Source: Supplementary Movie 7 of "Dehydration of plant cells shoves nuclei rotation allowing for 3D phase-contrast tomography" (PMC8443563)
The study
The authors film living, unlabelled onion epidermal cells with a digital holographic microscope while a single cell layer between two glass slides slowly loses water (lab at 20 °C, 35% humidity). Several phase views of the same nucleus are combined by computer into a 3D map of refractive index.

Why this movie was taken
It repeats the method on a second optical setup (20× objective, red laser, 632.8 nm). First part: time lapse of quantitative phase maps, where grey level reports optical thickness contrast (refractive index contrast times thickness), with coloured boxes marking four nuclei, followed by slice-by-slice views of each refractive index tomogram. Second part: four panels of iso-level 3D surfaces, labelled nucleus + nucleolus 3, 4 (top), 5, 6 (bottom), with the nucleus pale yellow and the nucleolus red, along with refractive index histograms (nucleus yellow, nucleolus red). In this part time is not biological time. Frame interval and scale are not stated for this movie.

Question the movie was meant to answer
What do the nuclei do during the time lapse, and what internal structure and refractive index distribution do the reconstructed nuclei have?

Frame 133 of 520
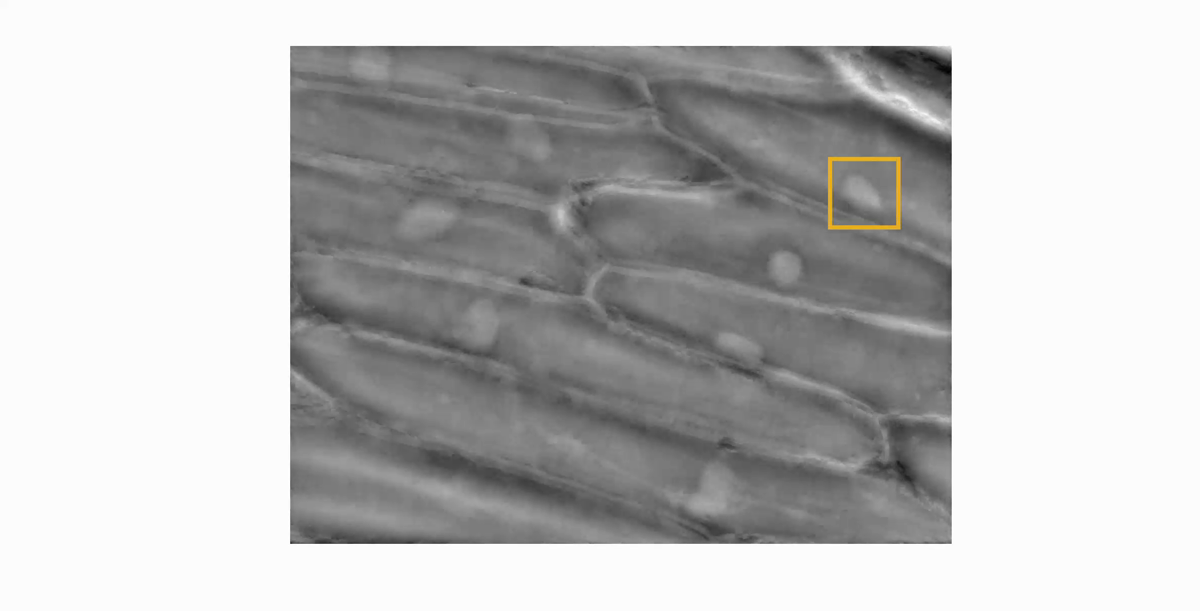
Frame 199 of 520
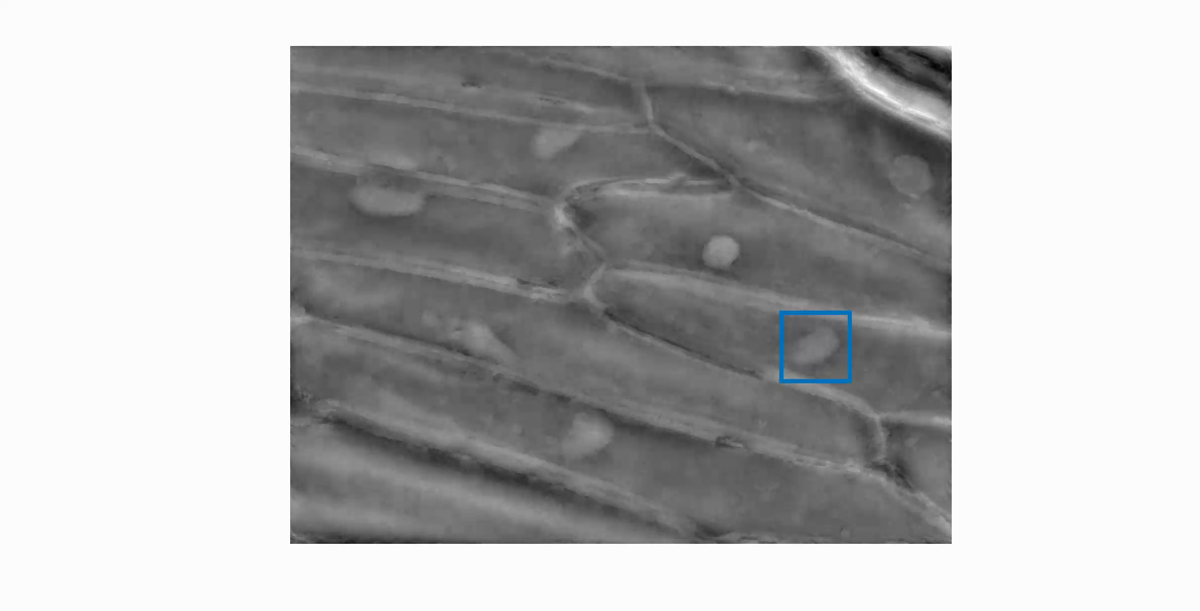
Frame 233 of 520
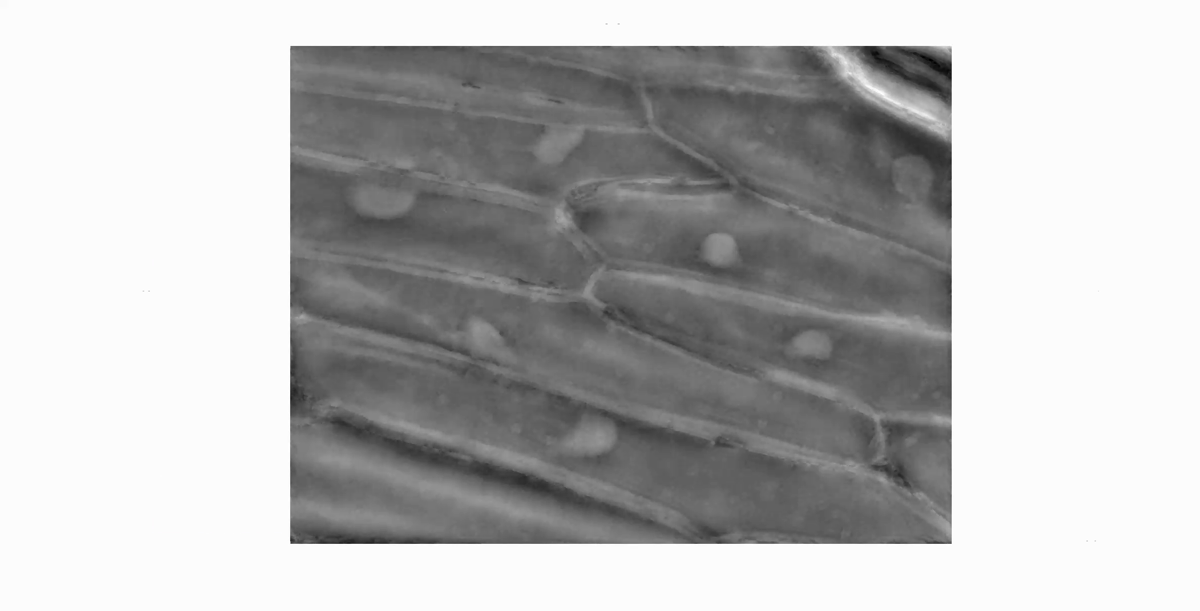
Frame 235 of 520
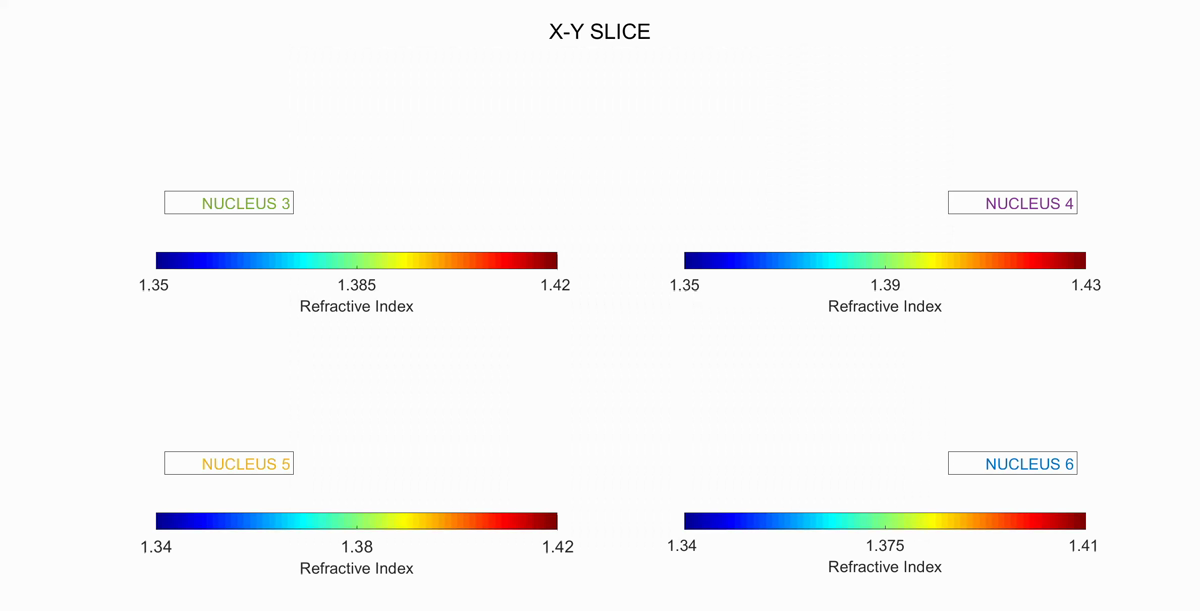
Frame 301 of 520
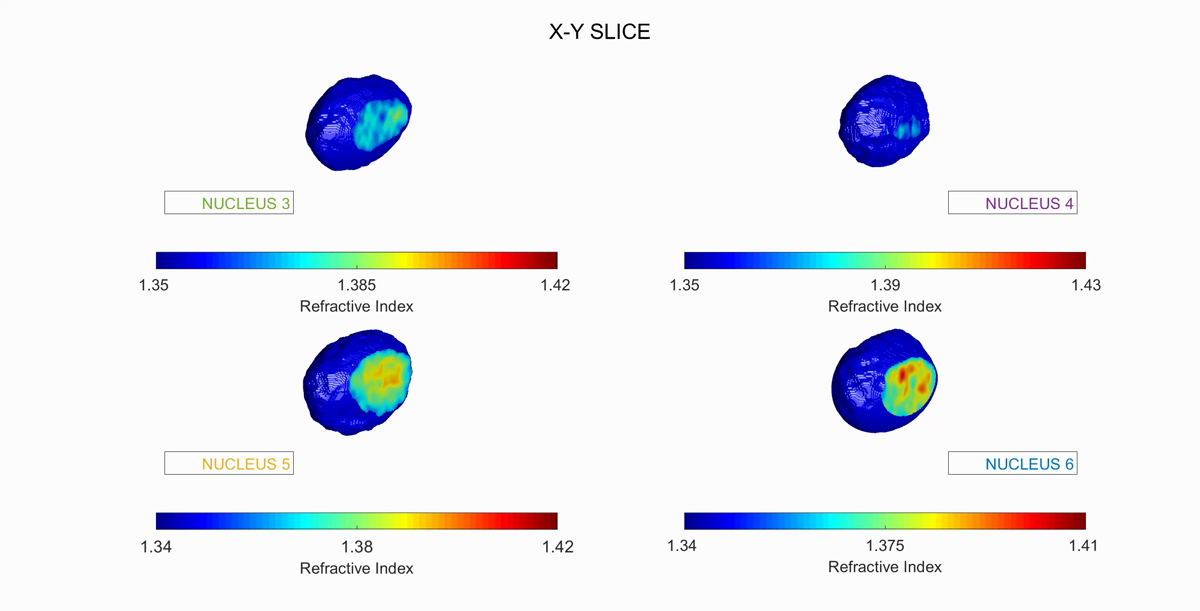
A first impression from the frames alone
An elongated nucleus stays a compact, bright disc for about 80 frames while its neighbour turns. Seen: nucleus 4 was a tilted oval around frames 60-67. It becomes a disc by about frame 119 and keeps a nearly circular, bright outline after the step at 152-153, while nucleus 6 next door still changes outline. The reconstruction (frames 447-519) shows nucleus 4 as clearly longer than thick. Inference: either its long axis now stands nearly along the light path and is held there, which would be unusual in a thin peripheral cytoplasmic layer and suggests suspension in a strand, or the nucleus has truly rounded up after mechanical stretch was lost. The second reading would break the rigid-body assumption of the tomography.

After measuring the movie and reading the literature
One onion nucleus looks round, not end-on
In a drying onion cell one nucleus keeps a round outline for the last 68 frames of the time lapse, but it was also round near the start, and the outline fits a flattened nucleus seen roughly from its broad side better than a long nucleus held on end; true rounding could not be tested.

The decisive test, a z-stack or labelled envelope, cannot be run on this movie, so pose and shape cannot be separated with certainty.

As an onion cell dries, its nucleus is pushed around and its outline changes. The first reader saw nucleus 4 turn from an oval to a lasting disc, and proposed that it stands on end or has truly rounded up.

Seen, in 1 of 1 nucleus: the late disc is real. In 68 of 68 frames from 166 to 233 the aspect ratio is below 1.2 (median 1.08), while nucleus 6 keeps changing outline. Three details alter the story. Frames 153-165 are still oval. Frame 152 to 153 is a splice or time gap. And the nucleus was already round at frames 13-40, before its oval phase. Later frames are calmer but not duplicates; the interval is unknown.

Standing on end does not fit. The paper's ellipsoid for nucleus 4, viewed end-on, would be a 13.8 x 9.5 um oval of 103 um2; the late disc is about 16 to 17.5 um across and 197-226 um2. A lens-shaped nucleus seen obliquely or from its broad side fits better. With a gradient-based outline, one body of about 21 x 18 x 11.6 um roughly covers the early disc, the narrow view and the late disc. Contrast times area stays near 29k to frame 152, which turning predicts but rounding would too.

Against this: with fixed-contrast contours the outlines fail a rigid-ellipsoid test over the whole movie, but not with the gradient outline, and 6 of 12 nuclei in Movie 8 fail slightly too. The late disc is also brighter than a broadside view should be. That rise depends on background and lies within the scatter of four neighbours (ratios 0.86-1.67), so I make no dry-mass claim.

Untested: tension, actin, suspension in a strand, volume change. I infer, for this nucleus only, that the tabulated middle axis (13.79 um) may be too small, since broader views exist outside the reconstruction; the paper's method takes it from the chosen window.

The source paper already reports that nuclei rotate and change projected outline; what it does not show is this nucleus's full course. In Movie 8 round runs occur in 9 of 12 nuclei, the longest 47 of 145 frames. Osmotic effects on plant nuclear shape are reviewed in PMC8222917. The finding is mostly ordinary rotation.

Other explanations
(a) Long axis nearly along the light path and held: about 4%. For: round outline only. Against: an end-on view of the paper's own ellipsoid would be oval and about half the measured area. Strand suspension is untested.
(b) True rounding after tension is lost: about 12%. For: the long axis shortens gradually (20.0 um at 75-110 to 17.3 um at 115-152); contour outlines fail the rigid test; contrast does not drop in the late disc. Against: the nucleus was a disc before the oval; the gradient outline fits one rigid body. Tension, actin and turgor are untested. The first reader's mass/peak test cannot separate tilt from rounding: both keep mass fixed and a given area gives a similar mean depth.
(c) Volume loss then flattening or spreading: about 7%. For: contour diameters go from about 18 to 15-16 and back to about 17 um. Against: the gradient outline shows much less change; no z information.
(d) Mainly measurement (overlying cytoplasm, dark halo, display scaling): about 7% as sole cause, but likely behind the late contrast rise. Defocus alone is unlikely to explain the broad early disc: edge width 2.7-2.9 um early against 2.9 um in the narrow view; late edges are a little sharper, 2.1-2.4 um.

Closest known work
PMC8443563 (source, opened) is nearest: same nucleus, and rotation changing nuclear outline is its central result. Left as new: only the outline time course of one nucleus outside its reconstruction window.
PMC8222917 (review, passages opened): onion epidermal nuclei are round or oval; cites Goswami 2020 that hyperosmotic mannitol affects nuclear shape in Arabidopsis root tips, with shrinking and stiffening; isolated spindle nuclei keep shape after actin or microtubule disruption. Differs: no single-nucleus course during drying.
PMC4844282 (plasmolysis review, passages opened): actin around the nucleus persists through plasmolysis; nuclear shape not addressed in the passages read.
PMC3982112 and PMC6582401 were seen in search only, not opened.

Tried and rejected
First tracking of nucleus 4 locked onto walls before 153; redone in a check. Two nucleus 6 tracks locked onto the wall; replaced in a check. Left-nucleus track is missing for 115-152 and fails near 220; nucleus 5 was lost. Exact duplicates rejected. Fixed-aperture mass was background-dependent (step at 153 with a dark percentile, gradual rise after 160 with the median), so no dry-mass claim is made. My earlier reading of non-rigidity is withdrawn after the gradient-outline test and the failures in 6 of 12 Movie 8 nuclei. Synthetic rotating ellipsoids of Table 1 shape checked the contour method: largest short axis 26.5 px, smallest long axis 24.5 px, so failures near 2 px arise from method alone; 3% of random views had AR<1.1, so a long-lasting disc is not expected from random poses of that shape.

